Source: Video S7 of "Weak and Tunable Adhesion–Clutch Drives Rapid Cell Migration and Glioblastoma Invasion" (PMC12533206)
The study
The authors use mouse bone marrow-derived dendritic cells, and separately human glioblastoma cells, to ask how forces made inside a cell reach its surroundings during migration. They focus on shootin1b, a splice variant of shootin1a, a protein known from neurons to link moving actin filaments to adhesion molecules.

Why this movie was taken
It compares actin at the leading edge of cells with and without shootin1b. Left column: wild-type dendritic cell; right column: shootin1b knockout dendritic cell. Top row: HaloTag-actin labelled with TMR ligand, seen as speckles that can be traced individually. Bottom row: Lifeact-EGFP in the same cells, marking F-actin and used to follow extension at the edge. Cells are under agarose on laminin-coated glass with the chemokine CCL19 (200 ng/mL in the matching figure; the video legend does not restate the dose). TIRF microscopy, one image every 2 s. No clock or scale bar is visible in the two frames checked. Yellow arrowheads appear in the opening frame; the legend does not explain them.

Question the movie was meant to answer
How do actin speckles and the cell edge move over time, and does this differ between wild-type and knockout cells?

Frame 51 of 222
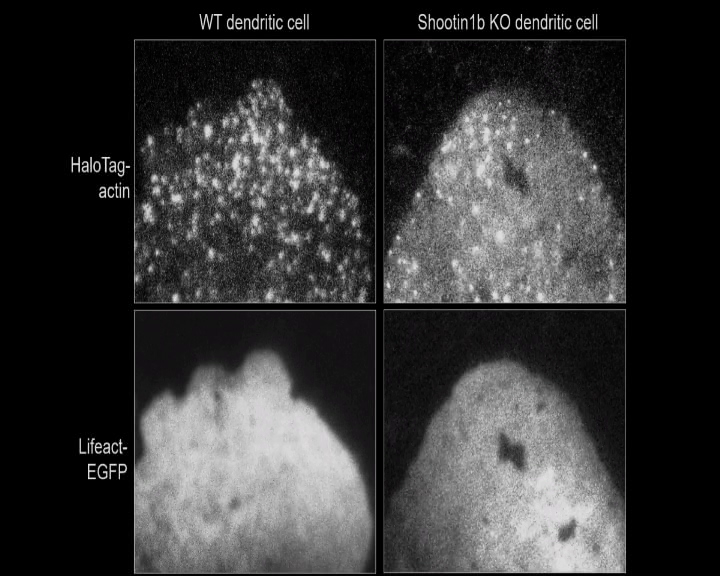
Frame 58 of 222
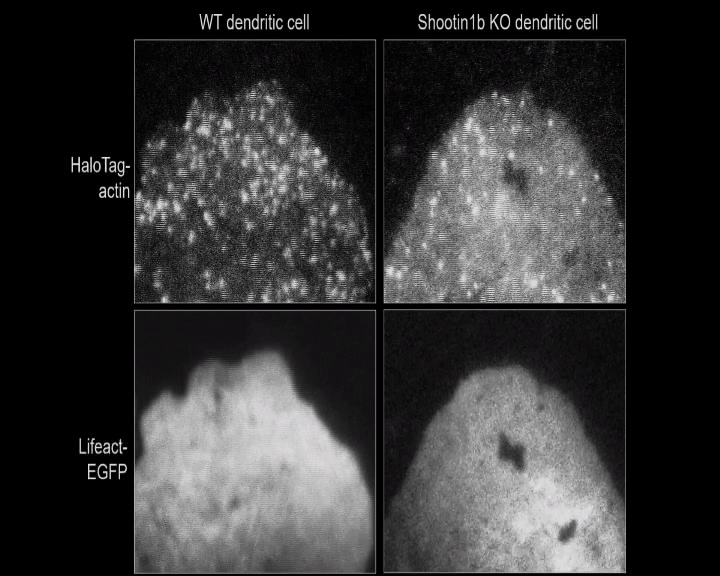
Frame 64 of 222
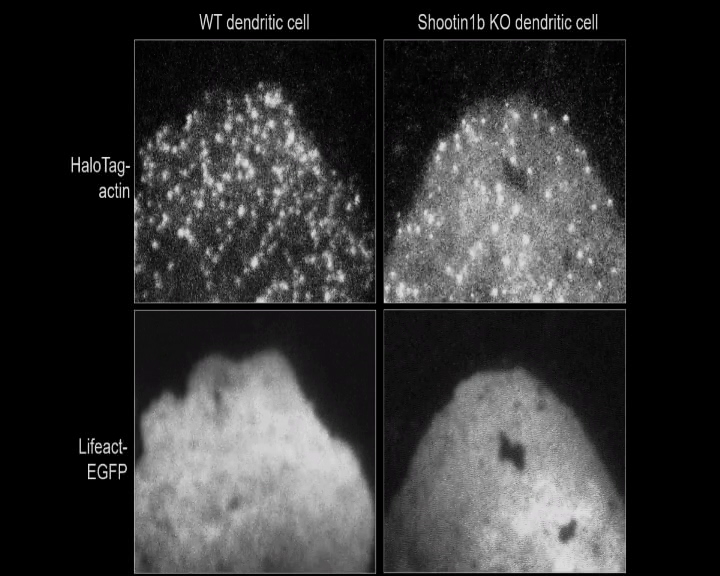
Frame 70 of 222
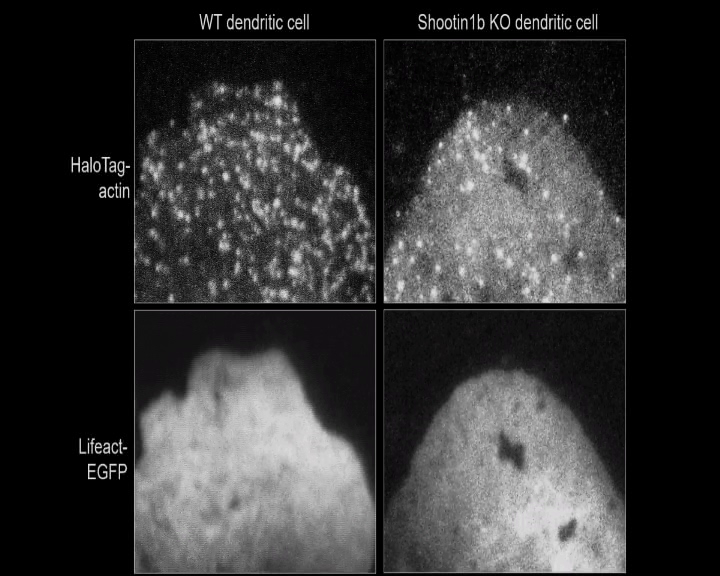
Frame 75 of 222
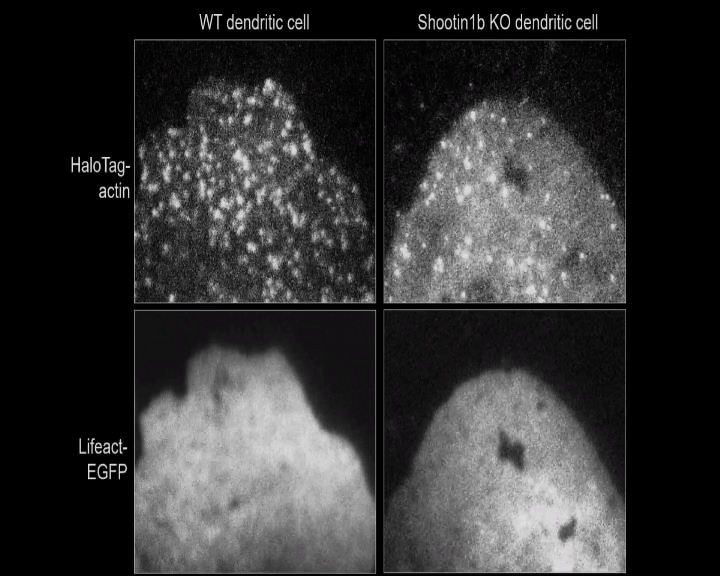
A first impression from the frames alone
Recurrent rearward-travelling zones of labelled actin that outrun the network and leave no clear Lifeact wave. Seen: dense speckle zones or front-parallel arcs appear near the wild-type front and then lie farther back. The clearest case is about frames 105-132; similar bands appear around 51-58 and 166-178. Earlier tracking in the notes put the clearest zone at roughly ten times the speed of the speckles inside it. Lifeact shows no obvious matching bright band. Inference: a wave of incorporation and disassembly could sweep through a nearly stationary network, renewing filaments without changing total F-actin much. Established elsewhere: excitable actin waves move by new assembly, but they usually raise F-actin signal. A wave of subunit exchange without a density wave would be unusual. Chance clustering of sparse speckles, focus changes and blended exposures are the main rivals, and the earlier and later bands are less certain than the 105-132 one.

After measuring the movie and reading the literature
Apparent actin waves match chance dot clusters
None of the three dense patches of actin dots said to sweep backward through one normal cell stands out from time-shuffled dots, although a wave raising dot density by less than about half could have been missed.

In one wild-type cell, 0 of 3 named dense bands exceeds chance. The main limit comes first: a band raising dot density 1.5-fold would usually be missed, and the proposed mechanism cannot be tested because the movie has no marker of assembly or severing.

Labelled actin here is sparse. Each dot marks labelled actin that joins the network, drifts slowly rearward and disappears. The first reader saw dense zones near the front and later farther back, and proposed a wave of filament renewal that outruns the network without a Lifeact change.

I recovered 95 exposures from the interlaced display and linked the dots. Most track fragments end within about five exposures; longer-lived wild-type dots drift about 0.2 pixel per exposure, and knockout dots faster, the same order as the paper's Fig 3G.

Uneven fields are seen in stills, but dots are no more clumped than in time-shuffled tracks; they are in fact more evenly spread. The three named bands reach 1.56-1.58 times the local average against shuffled limits of 2.11-2.49. A second scan of frames 105-132 gave p=0.30-0.88 across five column ranges, with forward bands as strong as rearward ones. Births and deaths show no rearward sequence (p=0.76 and 0.94), and without any dot detection the rearward correlation between adjacent tiles is slightly negative. Lifeact is unrelated to the fluctuations.

The column-band scan found injected rearward waves in 55-95% of trials at twofold and 100% at threefold, but in only 5-50% at 1.5-fold. The detection-free test is weaker: 32% for one twofold wave.

Results against my reading: the dots are not strictly independent, wild-type tile correlations depart slightly from zero (Z -2.5 rearward, +1.8 forward), and one knockout window beat its null. That window is one of ten comparisons, and the knockout's overall maximum is ordinary. Two cells in Video 6 show no consistent rearward travel.

The paper reports flow and polymerization rates; I found no wave in the text, figures and supplement text read. Published work already describes actin dots that appear throughout the lamellipodium and vanish within seconds. Genuine ventral waves raise F-actin signal, and fast immune-cell cortical waves exist; neither is matched here.

Shown: no detectable rearward coherence in this cell. Inferred: chance fluctuation joined by eye, about 90%.

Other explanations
Real rearward incorporation/disassembly wave: about 3%. Against: 0 of 3 bands, births, deaths and tile tests. Not excluded: a weak or single modest wave. The mechanism (Arp2/3, cofilin, coronin) is untested here; no such marker is in this movie.
Interlaced display as main cause: about 3%. It mixes two exposures in some displayed frames; whether it creates the impression was not tested separately.
Retrograde flow carrying a dense patch: about 2%. Flow of about 0.2 px/exposure is too slow.
Focus or illumination change: about 2%. Global speckle-intensity SD is 0.058 against 0.47 per tile.

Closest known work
Nearest: PMC9252579 (opened by passages). Same: actin speckles appear throughout the lamellipodium and vanish within seconds, enough to redraw a sparse pattern. Differs: other cells and a turnover model. Nothing new is left once the wave is not confirmed.
PMC3206032 (opened by passages): ventral F-actin waves, >30% F-tractin rise, 1.61 um/min, moving by polymerization and treadmilling. Differs: F-actin signal rises there; none was found here.
PMC5762918 (opened by passages): immune-cell cortical waves of actin machinery and F-BAR proteins at about 1 um/s, little dependent on lateral diffusion. Same: a fast pattern without matching material transport is possible. Differs: antigen-stimulated cells; no wave detected here.
PMC6705860 (abstract opening only): actin waves in crawling microglia.

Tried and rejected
Top-field-first ordering, replaced by bottom-first. Empty-bin kymographs. Births NaN, redone with deaths. One scan returned nothing, redone. A 2-D scan was null but less sensitive (2x found 24%, 3x 92%). KO births were cut from the printed output of a check and are taken from a check (rearward p=0.43). KO tile intensity rearward r=0.023, Z 1.5. KO real density is also less variable than shuffled.

